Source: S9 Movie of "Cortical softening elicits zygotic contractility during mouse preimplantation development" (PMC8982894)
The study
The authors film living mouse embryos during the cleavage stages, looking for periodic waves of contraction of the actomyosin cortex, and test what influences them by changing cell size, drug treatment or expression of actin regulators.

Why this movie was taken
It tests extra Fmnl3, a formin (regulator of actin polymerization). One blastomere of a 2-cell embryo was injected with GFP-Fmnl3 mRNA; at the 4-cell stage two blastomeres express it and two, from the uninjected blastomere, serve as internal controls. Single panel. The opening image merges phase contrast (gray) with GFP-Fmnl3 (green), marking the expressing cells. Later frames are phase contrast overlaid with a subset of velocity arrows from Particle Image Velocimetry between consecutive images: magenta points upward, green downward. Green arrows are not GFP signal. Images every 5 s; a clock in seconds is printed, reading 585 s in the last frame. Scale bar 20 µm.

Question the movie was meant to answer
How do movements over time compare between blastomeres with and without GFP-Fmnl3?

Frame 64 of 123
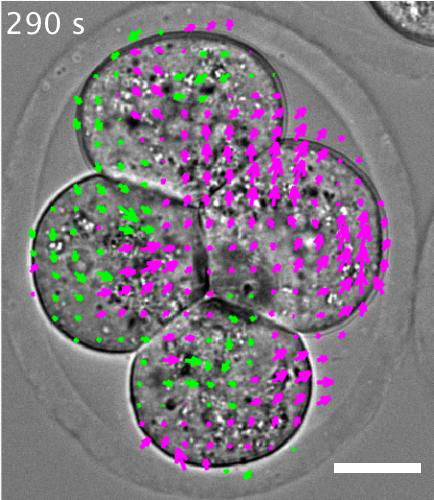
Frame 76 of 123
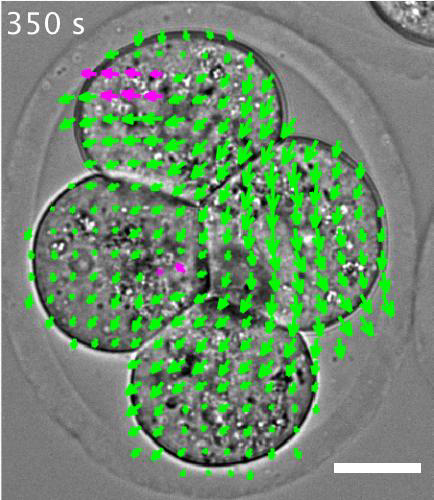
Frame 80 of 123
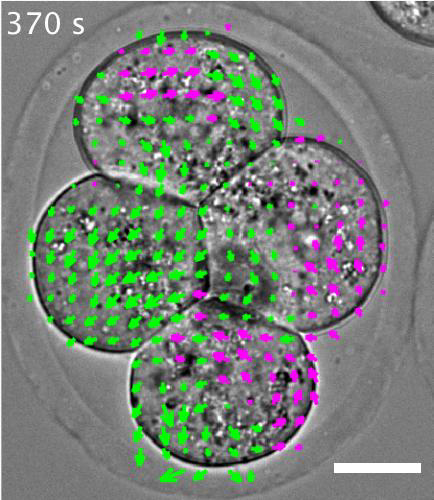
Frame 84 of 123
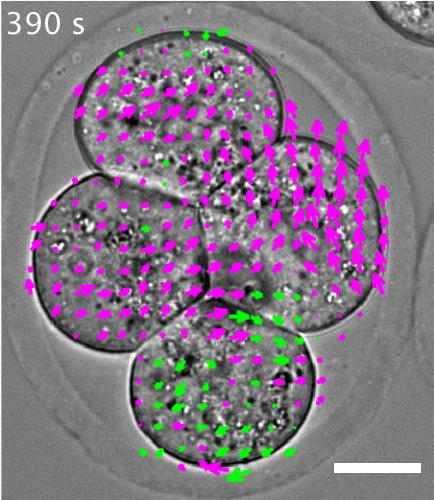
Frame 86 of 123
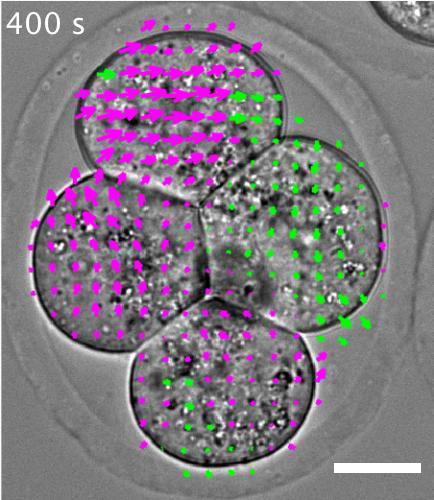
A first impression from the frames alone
One Fmnl3 blastomere makes large, slow surface excursions, mainly in the second half. Seen: after mostly weak early motion, this cell's flank bulges by about 0.6 µm over 290-345 s, partly retracts, bulges again until about 435 s, then draws in, sharply at 480 s, with a turnaround by 540 s. At 480 s the rest of the embryo moves the other way, so passive carriage is unlikely. Inference: extra Fmnl3 may lengthen the cycle or sustain each phase rather than only reduce amplitude, for example through longer-lived filaments that delay relaxation. The late onset could also reflect changing protein level, cell-cycle time or chance. Only about two excursions are seen.

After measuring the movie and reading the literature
Slow bulge of one Fmnl3 cell, not Fmnl3-specific
One side of a mouse embryo cell carrying extra Fmnl3 did push out by roughly 0.8 µm for about three minutes, but about half of that was the whole cell sliding sideways, and 4 of 5 cells without extra Fmnl3 made slow movements at least as large once sliding was removed.

What cannot be shown comes first: the cause. With one event, one saturated GFP image and no actin or myosin signal, neither an Fmnl3 mechanism nor a push from neighbours can be tested.

In this mosaic four-cell embryo the left and bottom blastomeres carry GFP-Fmnl3. The reader saw the bottom cell's right flank bulge slowly in the second half and proposed that Fmnl3 prolongs contraction phases.

The bulge is real. Arrows update only every 10 s, so I tracked the edge itself (noise about 0.015 µm). The flank draws in to -0.34 µm at 285 s, pushes out to +0.41 at 340 s, peaks at +0.52 at 440 s and is back by 515 s, visibly so in raw kymographs. But it is one shift of about 200 s with a notch, not two; the retraction is not sharp; the free pole barely moves.

About half is sliding. The interior moves right by 0.46 µm in step with the flank (r = 0.85), and the opposite flank moves in. With interior motion subtracted, flank travel falls from 0.86 to 0.50 µm and the second half (0.47) matches the first (0.43). A real change of shape remains, so it is not pure sliding.

It is not specific to Fmnl3. With sliding removed in S9 and S10, the flank's slow amplitude is reached in 4 of 5 cells without extra Fmnl3 (14 of 29 arcs) and in 5 of 5 with it (13 of 38 arcs); medians are 0.073 and 0.067 µm. In S9 itself only one of two uninjected cells matches, in an arc near a cell overlap. In the lab frame, with S3 added, 8 of 47 control and 3 of 38 Fmnl3 arcs reach the bottom cell's maximum.

Two things lean the other way. The slow-to-fast ratio is higher in Fmnl3 cells in the lab frame (p = 0.095), but weaker with sliding removed (p = 0.22), and loss of fast waves, which the paper reports, would raise it anyway. The sister Fmnl3 cell also moves slowly, though mostly early in the lab frame.

The paper plots one weak Fmnl3 vector from this embryo and compared periods without a significant difference (117.65 s, two embryos, against 100 s, p = 0.33). Its peak search ends at 200 s, so longer cycles would be missed; ten-minute movies cannot settle that. I judge this a low-frequency cell movement not specific to Fmnl3, about 75% likely, cause unknown.

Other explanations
1. Extra Fmnl3 lengthens the cycle or delays relaxation (about 10%). For: slow/fast ratio per cell, lab frame, 1.57-2.70 in five Fmnl3 cells against 0.99-1.95 in five GFP or uninjected cells, p = 0.095; the sister Fmnl3 cell also has slow motion with sliding removed (0.64 µm peak-to-peak, slow maximum 0.127), though in the lab frame its largest flank travel is in the first half (0.56 against 0.27 µm); the paper's two still-oscillating early Fmnl3 embryos have 117.65 s against a GFP mean of 100 and median of 84. Against: with sliding removed the ratio is 1.30-1.91 against 0.91-1.68, p = 0.22; slow amplitude is not higher; two of three DMSO cells score 3.0-3.2, though inflated by initial drift; losing fast waves alone raises the ratio; paper p = 0.33.

2. Recovery of normal waves as Fmnl3 falls (about 7%). For: the paper reports late 4-cell recovery. Against: that compares halves of the stage (hours), this is minutes; the shift is far slower than the GFP late period of 85 s. Protein level over time is untested.

3. Measurement artefact (about 5%). Against: seen in raw kymographs at several heights; noise about 0.015 µm. Slow focus or stage drift is not excluded: zona tracking was only fair (chain disagreement 0.06-0.12 µm).

Remaining 3%: none of these.

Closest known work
PMC8982894 (opened; source and nearest). Same: extra Fmnl3, fewer detectable waves, higher tension, period compared. Different: no analysis of slow flank shifts or of cell sliding.

PMC4759631 (opened in part by keyword). In fly follicle cells, losing the myosin phosphatase subunit flw replaces a 6.6-min actomyosin period with irregular, weaker pulses. Same: a regulator alters rhythm and amplitude of actomyosin pulses. Different: other regulator, cell and species; no formin.

Seen as search results only: PMC5364437 (FMNL2/3 and lamellipodial force), PMC13632457 (formins in melanoma cortex), PMC8096435 (mouse Myh9/Myh10 mutants). The fly Fmnl paper (source ref 26, said to dampen pulses) is known to me only through the source's citation; two searches did not find it.

Left as new: only the description that a mosaic blastomere slid by about 0.46 µm with one flank bulging. No paper reporting Fmnl3-lengthened surface excursions was found in six searches.

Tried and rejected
First edge tracker printed nothing, probably a time-out; a strict mask lost 29-58% of points, so the mask was relaxed. Removing motion by harmonics on the free arc was set aside because size and shift are confounded there; interior texture tracking was used (first try crashed). Jumpy control arcs (1.2-1.5 µm early swings) were treated as tracking errors and excluded; this choice removes more control than Fmnl3 arcs. No neighbour or zona trace predicts the bulge. S3 DMSO drifts at the start: kept in the lab-frame arc count (3 of the 8 control hits are DMSO), left out of the ratio tests and of a check. Without DMSO the lab-frame controls are 5 of 29 arcs. Corrected from my first draft: I had written that the sister Fmnl3 cell has no comparable event; a check shows that with sliding removed it reaches the same slow amplitude. Arcs within a cell are not independent; the p values are on cells, from only two movies.

